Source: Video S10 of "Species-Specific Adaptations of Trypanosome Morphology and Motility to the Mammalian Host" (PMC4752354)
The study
The authors use high-speed microscopy to compare the motility and cell shape of four African trypanosome species that infect livestock (T. vivax, T. brucei, T. evansi, T. congolense), in blood and in artificial environments.

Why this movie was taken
It is one of a set used for single flagellar beat analysis, one cell per movie. It shows T. vivax strain IL 2136 in a fresh, undiluted wet film of mouse blood, among red blood cells and other trypanosomes. There is one panel, in greyscale, with no fluorescent marker. The flagellum is attached along the cell body. The white lines are drawn by the authors: each marks the position of the analysed cell's posterior end at the start of a flagellar beat. A yellow arrow in the first frame probably points to the analysed cell; the white circle at right and the black diagonal line are not explained. Recorded at 500 frames per second (2 ms apart); many frames in the file are repeats, and no clock is printed. Scale bar 10 µm.

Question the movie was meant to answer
How does this cell move from one flagellar beat to the next, and do its surroundings affect its movement?

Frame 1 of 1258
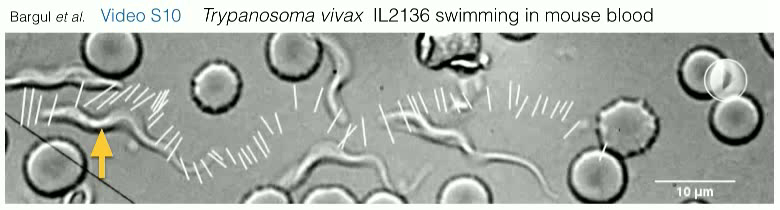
The system is a single *Trypanosoma vivax* swimming through mouse blood, driven by one flagellum attached along its body. In trypanosomes generally, dynein motors in the flagellum's microtubule axoneme slide neighbouring doublets and bend it. Waves usually start at the thin anterior tip and run toward the posterior, so the tip leads. Because the flagellum is attached, each wave also bends the microtubule-supported body. At this scale viscosity overwhelms inertia, so the cell gains ground only while it beats, and nearby surfaces can change what a beat achieves. The movie asks how far each beat carries the cell, and whether its neighbours alter that.

The analysed cell, probably the arrowed one, is caught mid-wave: its body is thrown into shallow bends, with the broader, probably posterior end by the first beat marks and the body tapering away along the marked route. One still cannot show the direction of the wave or of travel. It lies in a narrow gap between another trypanosome and a red cell, with more of both ahead, some red cells crenated. The authors' marks already give the coming result: steps of unequal length along a winding path, crowded in places, which hints that progress per beat is not constant.

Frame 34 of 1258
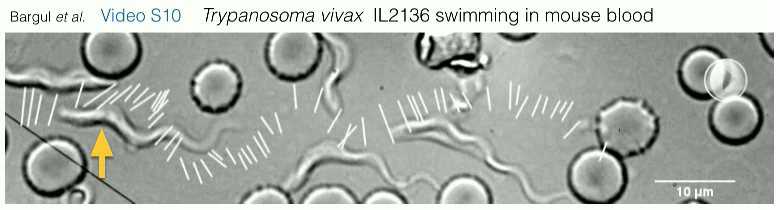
The flagellum is now driving the cell forward with waves that run from tip to base. A new bend forms in the thin anterior part, which first straightens and then hooks round. This bend and the crest ahead of it then travel back toward the broad end while the whole cell moves the opposite way, thin end first. That settles the earlier uncertainty: the broad end is posterior and trails. It advances roughly 2 µm and passes one of the authors' beat marks.

Dynein-driven sliding probably switches sides along the axoneme to make each bend. Pushing fluid backward with the moving bends gives forward thrust, and the attached body bends with them. The thicker body visibly bends less sharply than the slender front, presumably because it is stiffer.

The adjacent trypanosome and red cells hardly shift, so nothing here shows that contact aids or hinders this beat. The trypanosome further ahead also bends, yet its posterior gains little ground, so beating alone does not guarantee progress.

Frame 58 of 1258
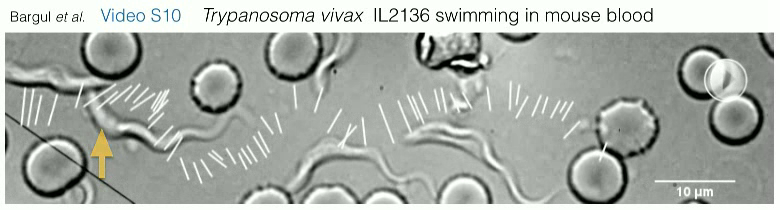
The analysed cell's travelling wave has now run into its broad posterior, and the beat ends by swinging that end sideways. The trough under mid-body moves back roughly 3 µm while the crest behind it flattens. The posterior end, slow to move at first, then swings toward the neighbouring trypanosome until the two appear to touch or overlap. It ends about 4 µm away, but the thin anterior gains much less ground, so part of that shift is swing rather than whole-cell progress. This may be one reason the posterior marks wander and differ in spacing.

The posterior also looks broader as it swings. The body is probably rolling, as expected when a flagellum winds around a trypanosome, though a tilt out of focus could look similar.

The neighbour and red cells do not yield, so a push off them is possible but unproven. Farther ahead, one trypanosome advances about 2 µm in open plasma, while another beside clustered red cells bends its anterior but keeps its posterior in place.

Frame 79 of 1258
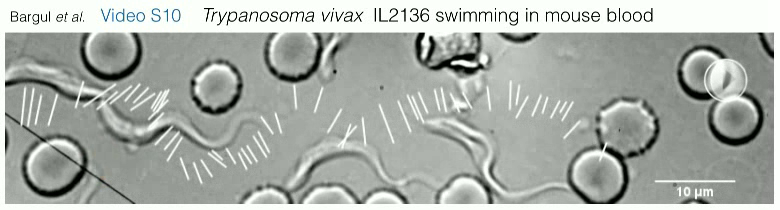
The flagellum now pulls the trailing end forward, so the sideways swing turns into progress. The next bends travel back along the body: the mid-body trough moves about 4 µm rearward and merges into one long arc through the broad posterior, and a crest takes its former place. The posterior moves about 1.5 µm along the route. That the wave moves back further than the cell advances fits swimming by viscous drag, in which a wave slips through the fluid rather than gripping it.

A bright, broken line now crosses the thick body. It is probably the attached flagellum coming into view as the cell rolls, though internal structures could look similar.

The neighbouring trypanosome flexes but remains in contact with, or overlaps, the posterior without stopping it. This argues against firm attachment, but cannot show whether contact adds thrust. Ahead, the trypanosome in more open plasma gains another 2 µm, whereas the one by the clustered red cells reshapes its bend with its posterior still in place.

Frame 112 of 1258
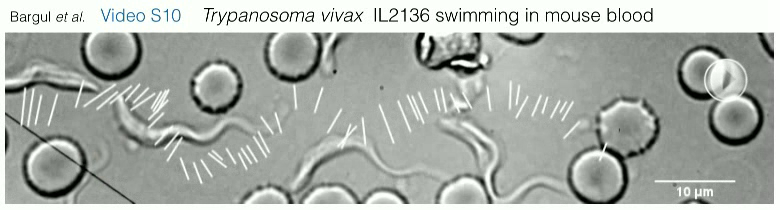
The flagellum completes another tip-to-base wave, and the cell draws clear of its neighbour. A crest travels about 4 µm back along the body and flattens where it meets the thick posterior, while a new trough forms in front of it. The posterior creeps less than 1 µm as the crest approaches, then advances about 1.5 µm as it dies out. Progress therefore comes unevenly within a beat, probably because the stiffer rear is pulled along only once the bend reaches it and straightens.

The neighbour's tapered end draws back slightly as the gap opens. Separation without visible tugging further weakens the idea of adhesion, though a brief push remains possible. A small particle beside the body stays put as the cell slides past, so it is not part of the cell.

Ahead, the trypanosome in open plasma gains another 2 µm; the one among clustered red cells extends its anterior, yet its posterior still holds, perhaps wedged or adherent.

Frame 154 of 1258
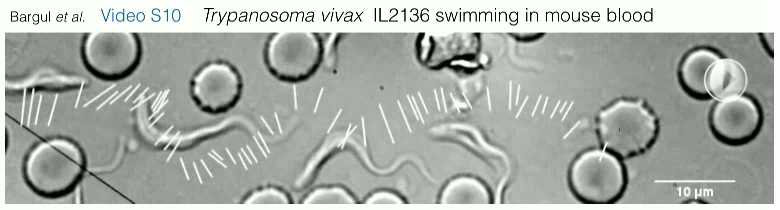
The flagellum keeps sending waves rearward, but more of each beat now goes into bending the cell than carrying it forward. One crest travels about 4–5 µm back along the body and fades at the thick rear. The next nearly flattens before getting there, leaving a straighter mid-body joined to a sharply hooked posterior. The posterior tip shifts about 2.5 µm, fastest as the first crest reaches the rear, whereas the outside of the hook moves only about 1 µm. Much of this step is therefore pivoting. Probably the incoming bends add curvature that the stiffer rear is slow to release.

The neighbour's end draws back another 1 µm or so and the nearby red cells stay put, so the hook forms without visible contact, favouring the flagellum and viscous drag as its cause.

Ahead, the trypanosome in open plasma stops gaining: its anterior swings away past the red cells while its posterior slips back about 1 µm. Open space alone does not ensure progress. The one by the clustered cells still beats with its posterior held.

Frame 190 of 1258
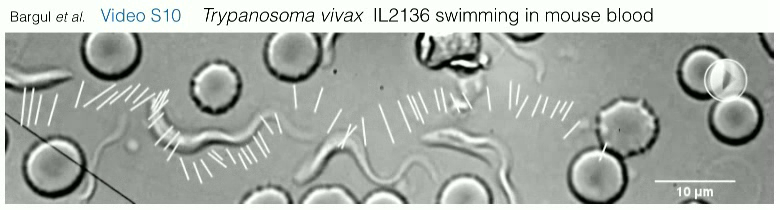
The flagellum now turns the hooked posterior into forward progress again. A crest formed ahead of mid-body runs about 7 µm rearward and flattens against the hook. The trough behind it in the train then merges with the hook into one broader, shallower arc, as in the earlier beat that followed a sideways swing. The posterior tip barely moves while the crest travels, then advances about 1.5 µm as it dies out. This supports the idea that the stiff rear stores curvature and releases it late, though a partial roll could also make the hook look more open. Another crest is already following.

The crest passes within about 1 µm of the crenated red cell, which neither shifts nor dents, so no push is visible. A nearby wall could still alter drag.

Ahead, the trypanosome in open plasma slips back about another 1 µm. The one by the clustered red cells passes waves along its slender anterior, yet its posterior stays put, consistent with being wedged or adherent.

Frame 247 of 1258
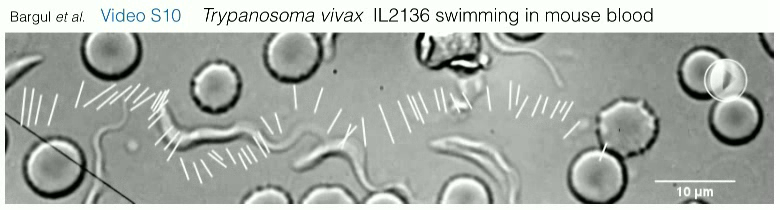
The analysed cell keeps beating but gains little ground: its flagellum sends at least two more waves rearward, and the posterior advances only about 1 µm. Crests repeatedly reappear in the thin anterior and flatten at the thick rear, where the hook remains as a sharp elbow behind a straighter mid-body. The posterior lies where the authors' beat marks crowd together at the turn, fitting short steps per beat. Probably the bent rear adds drag and diverts thrust into turning.

The neighbour behind withdraws steadily by about 4 µm and narrows from broad to tapered, probably rolling as it swims off. With that cell gone and the red cells still, visible obstruction does not explain the slow progress. Unseen contact above or below remains possible.

Ahead, the trypanosome in open plasma regains roughly 1 µm. The one by the clustered red cells swings its posterior sideways by over 1 µm, so my earlier idea that this end was wedged or adherent looks weaker. The analysed cell's anterior now reaches close to it, without a clear push.

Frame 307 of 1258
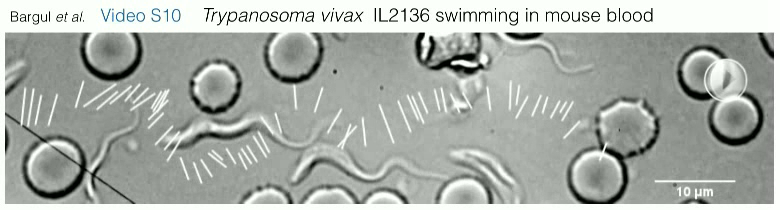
The analysed cell's flagellum now straightens the hooked rear, turning the posterior into line with the body. At least two crests travel back along the body. As the first fades, the elbow persists and the posterior creeps. When the next crest, which has run several micrometres from the thin anterior, reaches the thick part, the hook opens and the posterior swings into line with mid-body. The end shifts roughly 4 µm, mostly late and across the body axis, while the thick mid-body advances far less, so this is largely reorientation. It supports the idea of late release of stored curvature, though rolling may contribute.

The crest comes very close to the crenated red cell, perhaps touching it, but the red cell stays put, so a push off it remains unproven. The anterior now reaches or overlaps the trypanosome by the clustered red cells, which extends its own anterior while its posterior gains little ground. The one in open plasma advances about 2 µm.

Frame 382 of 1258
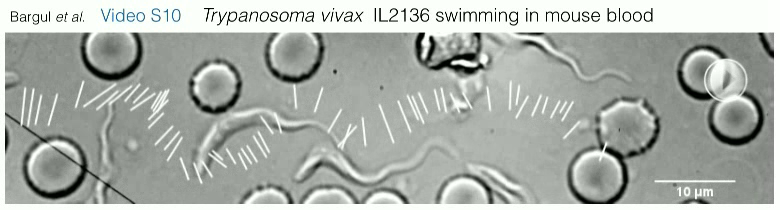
The flagellum pauses for about one beat, and the cell settles into a single long arch. At first the waves keep running rearward at the earlier cadence, about 21 frames per beat. The last crest then spreads through the thick body instead of dying out. From about frame 350 to 375, longer than a normal beat, the slender anterior lies almost straight and hardly changes shape; a new bend forms in it only at the end. Its tip lies over the trypanosome ahead throughout, so contact may have held it, but a spontaneous pause in a cell lying above or below would look the same.

The posterior meanwhile swings away from the crenated red cell, roughly 6 µm in all. About 2 µm of that comes during the pause, while the tip stays nearly in place. With no wave passing along the front, this is probably curvature spreading through the stiff rear rather than propulsion.

The body broadens and the bright, broken line returns as the arch forms, then it narrows, probably because the cell rolls. The last crest seems to graze the crenated red cell, which neither moves nor dents. The trypanosome ahead still beats with its posterior nearly fixed, so the pause belongs to this cell; one beyond the distorted red cell advances about 4 µm.

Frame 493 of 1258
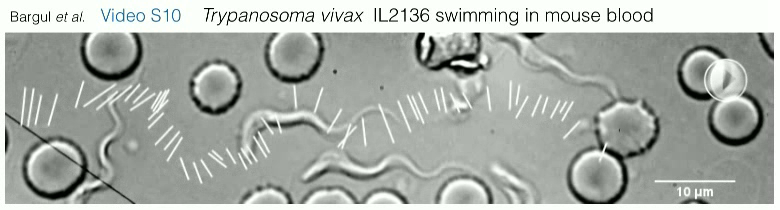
The flagellum now beats regularly again, about once every 24 frames, and carries the cell forward with its rear still sharply bent. The posterior arc first tightens into an elbow beside the crenated red cell. Four or five crests then run rearward from the thin anterior and flatten at that elbow. The elbow advances about 4 µm and the posterior end about 5–6 µm, past several closely spaced beat marks. Because elbow and end move together, this is mainly whole-cell progress rather than pivoting, so a hooked rear alone does not stall the cell as I suggested earlier, though it may still shorten each step. The elbow probably keeps its shape because incoming bends replenish curvature as fast as the stiff rear releases it.

The elbow, close to or touching the red cell at first, draws roughly 2 µm clear while progress continues, so contact is not needed for this thrust. The anterior also swings off the trypanosome ahead into open plasma as the beat resumes, which may ease its way. That trypanosome still beats with under 1 µm of posterior gain. The one beyond the distorted red cell reaches another crenated red cell, which does not move.

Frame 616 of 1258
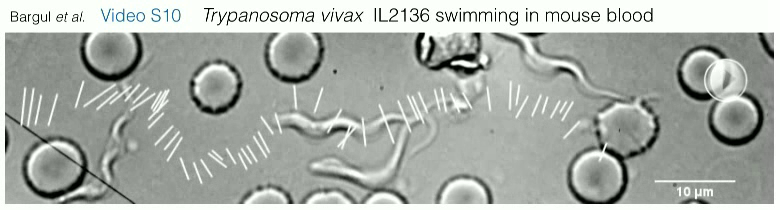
The flagellum now draws the hooked posterior back into line without halting forward progress. About five or six beats pass, one every 21–24 frames, and their crests run rearward from the slender front. The elbow shrinks steadily rather than snapping open, and the posterior advances about 4–5 µm while moving a similar distance sideways, roughly along the authors' marks. The rear thus follows the route already taken by the body. The balance I proposed for the persistent elbow was temporary: pull from the beating front has probably outweighed the curvature fed into the stiff rear. The thick body broadens and its bright line returns, again suggesting roll.

The trypanosome ahead turns its anterior across the analysed cell's front and folds sharply at mid-body, its posterior gaining only about 1 µm. Its bend begins before the two overlap, so contact did not start it, and the analysed cell keeps beating and advancing during the overlap. Beyond, another trypanosome slides its anterior along the crenated red cell's edge without moving it, so that contact diverts or accompanies swimming rather than blocking it.

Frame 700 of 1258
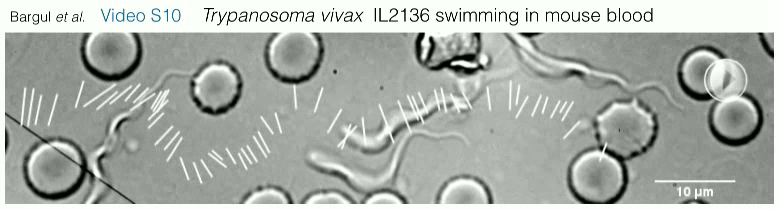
The flagellum first falters, then drives the cell's best sustained advance so far. The two shallow bends of the thick body merge into one long arc, and the visible front lies almost straight from about frame 628 to 650, roughly one beat. Its tip is lost against material beside the distorted red cell, so it may still be moving or may be held there. During this lull the posterior swings sideways, to within 1–2 µm of a red cell, much as it did in the earlier pause. When a fresh bend enters the front, the posterior runs forward steadily along the arc, for a net gain of about 8–9 µm past several marks. The arc's deepest point moves less than 2 µm meanwhile, so the body slides through a bend that is almost stationary in the blood. Unlike earlier bends, this one slips little. The thin front is probably pulling the stiff rear along its own track.

The folded trypanosome lies close alongside the arc and could resist its sideways slip, but it shifts only about 1 µm and no push is evident. It whips its anterior clear, yet its posterior hardly advances. The trypanosome beyond slides about 5 µm past the crenated red cell, which stays put.

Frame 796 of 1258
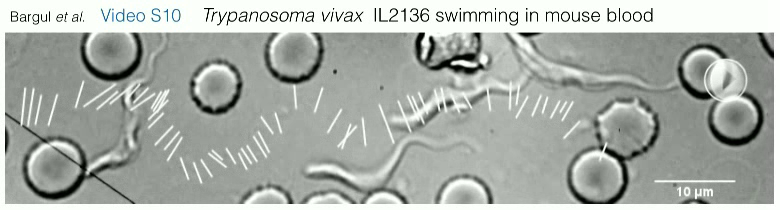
The flagellum repeats the slow-then-fast pattern seen earlier: it first swings the posterior sideways, then draws it forward. The old arc shifts slightly rearward and opens at the thick end, while a crest ahead of it moves roughly 2–3 µm back along the body. Meanwhile the posterior swings nearly 2 µm toward the folded trypanosome, gaining little ground. As the crest flattens and the rear straightens, the posterior runs forward about 5–6 µm, finishing close to the track its own body had occupied. This supports late release of curvature, with the front leading the stiff rear.

The folded trypanosome's anterior limb comes close to the moving body, possibly touching, during the fast run. Contact therefore does not stop the cell, though any added thrust is unproven. The folded cell whips its anterior and pivots its posterior, but gains no ground.

Ahead, the analysed cell's anterior now overlaps another trypanosome, whose own tip reaches a red cell without moving it. Near the starting point, another trypanosome advances, its posterior brushing an immobile red cell.

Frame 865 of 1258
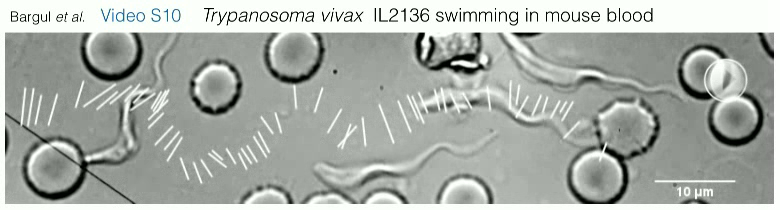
The analysed cell's flagellum keeps drawing the stiff rear along its own track, but the advance fades. The posterior runs about 2 µm early on, then slows and briefly almost stops, for a net gain of about 4 µm past several closely spaced marks. Meanwhile the thick body settles into a long, shallow arch, and new bends appear in the slender front. The slowing probably reflects the rear having used up its stored curvature before the next bend arrives.

The anterior swings off the trypanosome ahead and bends toward the large crenated red cell, coming close to or touching it around the time progress slows. Obstruction could therefore contribute, although the red cell neither moves nor dents.

The folded trypanosome opens out as its sharp crest moves about 4 µm rearward and flattens. Its rear broadens, probably by rolling, yet its posterior gains only about 1 µm. Near the starting point, the trypanosome beats and bends more sharply with its posterior still against a red cell, now making no clear progress; adhesion is possible but unproven.

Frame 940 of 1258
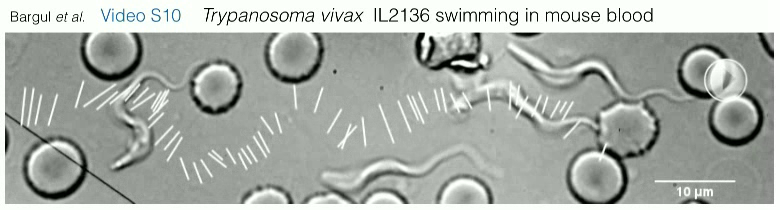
The analysed cell's flagellum pauses again for about one beat, then restores the advance. From about frame 877 to 895 the slender front lies straight, with its tip at or over the notch between the crenated and smooth red cells, and the thick body forms one shallow arch. The posterior still creeps forward, only about 1 µm. New bends then enter from the front at the usual cadence, one sharpens into an elbow as it travels back, and the posterior continues along the body's own track, for about 5 µm in all.

This lull looks like the earlier two, and each time the tip lies against or across something: a trypanosome, the material by the distorted red cell, and now this notch. Contact could therefore briefly hold the tip or suppress bending, although overlap without contact and a spontaneous pause remain possible. Contact does not always do so: the anterior later probes each red cell in turn while beating and advancing. Neither red cell is displaced.

Near the starting point, the trypanosome's posterior draws roughly 3 µm clear of its red cell, making firm adhesion unlikely. The formerly folded cell still beats with little gain. Another trypanosome's body narrows beside the analysed cell, probably by rolling, as its posterior enters view and its bent front skirts the crenated red cell.

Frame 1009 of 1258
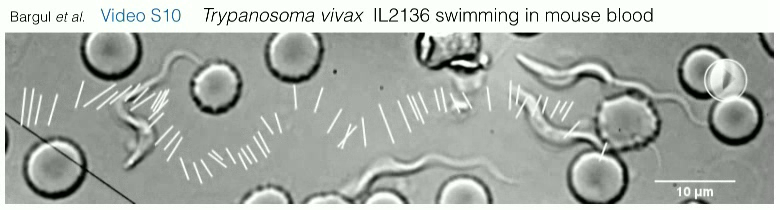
The flagellum drives the analysed cell into the notch between the crenated and smooth red cells, and the stiff rear keeps following. The slender anterior alternates between sweeping across the crenated cell's edge and bending into the notch. A faint curve now beyond the crenated cell is probably its tip, which would mean the flagellum has passed above, below or between cells that look nearly in contact.

The posterior gains roughly 7–8 µm, apparently pausing midway, though its starting point is hidden by overlap. Contact therefore permits a good advance. The red cell's near rim wavers by less than 1 µm without lasting displacement, too little to prove a push. The last marks lie further apart, so the notch may lengthen later steps. As a trough deepens in the thick body, it broadens again, probably by rolling.

The formerly folded trypanosome finally gains about 3–4 µm, its rear sliding against or across the clustered red cells, so lasting attachment is unlikely. The trypanosome beside the analysed cell gains only 1–2 µm despite vigorous anterior beating.

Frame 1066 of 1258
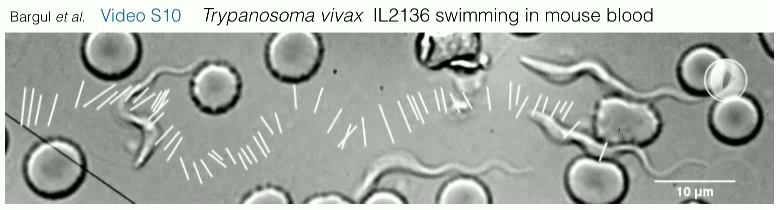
The flagellum now makes the analysed cell push visibly on its surroundings: as the body squeezes through the notch, passing bends deform both red cells. The smooth cell's rim first flattens by about 0.6 µm and rounds up almost fully again, an elastic recoil. Another bend then presses a dent about 1.4 µm deep into its shoulder, and the deepest point shifts roughly 1 µm rearward with the travelling wave. The crenated cell's outline also becomes squarer and notched, perhaps helped by the trypanosome along its opposite side. Overlap can distort edges, but these coordinated changes argue for real pressure, so the earlier rim waver was probably a push too. In earlier work on *T. brucei*, red cells were displaced but not deformed (PMC3499580). Here they deform and stay in place, perhaps because the thin film holds them.

Because the red cells push back, they could give the bends something firmer than plasma to work against. Yet the posterior gains only about 3 µm, so contact has not yet proved to speed this cell. The slender anterior emerges several micrometres into open plasma, confirming passage through the notch. The formerly folded trypanosome gains about 2 µm; the one beside the crenated cell gains less than 1 µm.

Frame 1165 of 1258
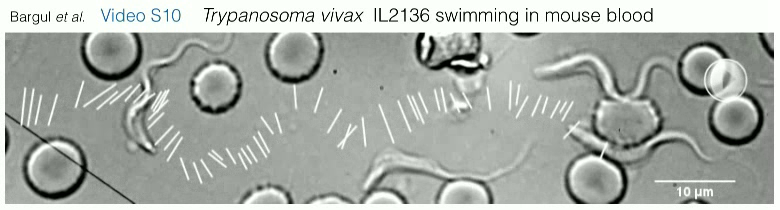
The analysed cell's flagellum first throws the stiff rear sideways, then draws it into the notch behind the body. As a passing bend becomes one long arc, the posterior swings roughly 3 µm. It then follows that arc forward by about 4–5 µm, pausing briefly midway and ending with another sideways shift into line. The thick body broadens and later narrows, again probably by rolling, while its trough hugs the crenated cell's underside.

The smooth red cell's sharp dent evens out as the bend passes, but the cell does not recover: the rim facing the parasite stays pressed in by about 1 µm at its shoulder, and the cell bulges slightly away. The thick body now fills the notch, so it probably keeps the red cell squeezed. Both red cells hold their place, so they could act as a yielding guide and foothold, though this step is no larger than some in open plasma.

The trypanosome across the crenated cell deepens a bend into a U against its rim, which flattens. The bend stays nearly fixed there while the posterior gains about 2 µm, which suggests purchase on the red cell, though overlap is possible. The formerly folded trypanosome beats without gaining ground.

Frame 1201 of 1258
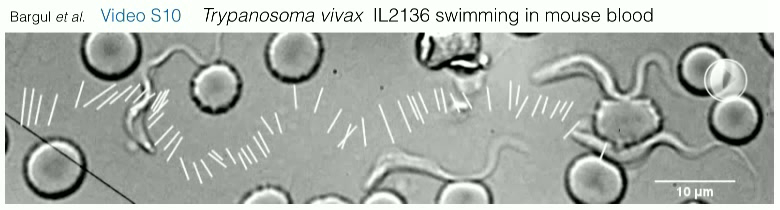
The analysed cell's flagellum sends one more bend back toward the notch while the next forms ahead of it. The crest beside the crenated red cell sharpens and lies about 1 µm further back, the slender anterior gains a fresh bend, and its faint tip reaches further into open plasma. The posterior gains well under 1 µm, as in earlier beats when the bend had not yet reached the stiff rear.

Across the crenated cell, the other trypanosome tightens its anterior crest while its U-bend stays seated on the flattened rim. That fits purchase on the red cell, but its posterior barely moves, so the contact produces no visible gain here. The formerly folded trypanosome hooks its anterior without advancing.

All this happens at the start. Every cell then stops at once, so the recording is being held on one image; this says nothing about the flagella stalling, and whether the notch lengthens this beat stays open.

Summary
The *T. vivax* cell swims tip-first. Its attached flagellum sends bends from the slender anterior toward the broad posterior, probably through dynein-driven sliding, and viscous drag on them yields thrust. When it beats regularly, it does so about once every 21–24 frames. Times are frame numbers because repeated frames leave the real interval uncertain.

- Frames 1–112: the cell slips free of a neighbour, alternating sideways swings with short advances.
- Frames 154–382: its rear hooks and partly straightens. Progress is slow and much of it is turning. Bending in the front pauses for about one beat (350–375), and the body forms one long arch.
- Frames 382–616: beating resumes; the cell advances with a bent rear, which then realigns.
- Frames 616–865: after another lull in the visible front (628–650), the rear runs along the body's own track. The best advance, about 8–9 µm, comes by frame 700, and progress fades by 865.
- Frames 865–1201: after a third lull (877–895), the anterior probes, then threads, a notch between two red cells. Both deform (1066), and the smooth one stays pressed in (1165). The image is then held.

The posterior's net displacement is roughly 65 µm. The body repeatedly broadens and narrows, probably by rolling.

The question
Partly. The cell moves persistently forward in unequal steps. Cadence is much the same during the slow turn (160–340) and the faster advance (480–620), so step length varies more than beat rate. The authors' marks lie under 1 µm apart at the early turn but about 2–3 µm apart along parts of the open-plasma path.

Surroundings clearly engage the cell late on: it dents the smooth red cell and probably reshapes the crenated one while threading between them (1009–1165). Contact therefore permits passage and could supply a foothold. In *T. brucei*, obstacles spaced like blood cells do raise speed (PMC3499580). Faster swimming is not shown here, since open-plasma advances were as large (616–700). Contact may also interrupt beating: in all three lulls the tip lies against or across something. The early slow turn, however, had no visible obstruction. The final marks, nearly 5 µm apart, suggest a long step in the notch, but the posterior is still near the penultimate mark when the movie freezes.

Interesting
1. The front goes straight for about a beat, three times. Each time its tip overlaps or touches another cell or cell-derived material (350–375, 628–650, 877–895), while the rear swings or creeps. Mechanical load on the tip might suppress new bends. I am sure of the first and third lulls, less of the second, where the tip is hidden; the cause is unproven, because other contacts brought no pause. Test by touching the tip with a pillar or trapped bead while tracking bend initiation.

2. Beating and progress are separable. The trypanosome by the clustered red cells beats throughout but gains little until about frame 1009, and the analysed cell keeps its cadence while its steps shrink. Wave shape, surface drag or late release of curvature by a stiff rear could explain this. I am sure of the contrast, not its cause. Test by comparing waveforms and roll in three dimensions, in deep and shallow chambers.

3. Red cells may act as yielding footholds. A dent about 1.4 µm deep in the smooth cell shifts with the bend (1066), and another trypanosome keeps a U-bend seated on the crenated cell (1165–1201). Pressure is likely; useful thrust is uncertain. In *T. brucei*, red cells were reported as displaced but not deformed (PMC3499580), so the thin film may matter. Test with normal and stiffened red cells or elastic pillars, measuring force and distance per beat.

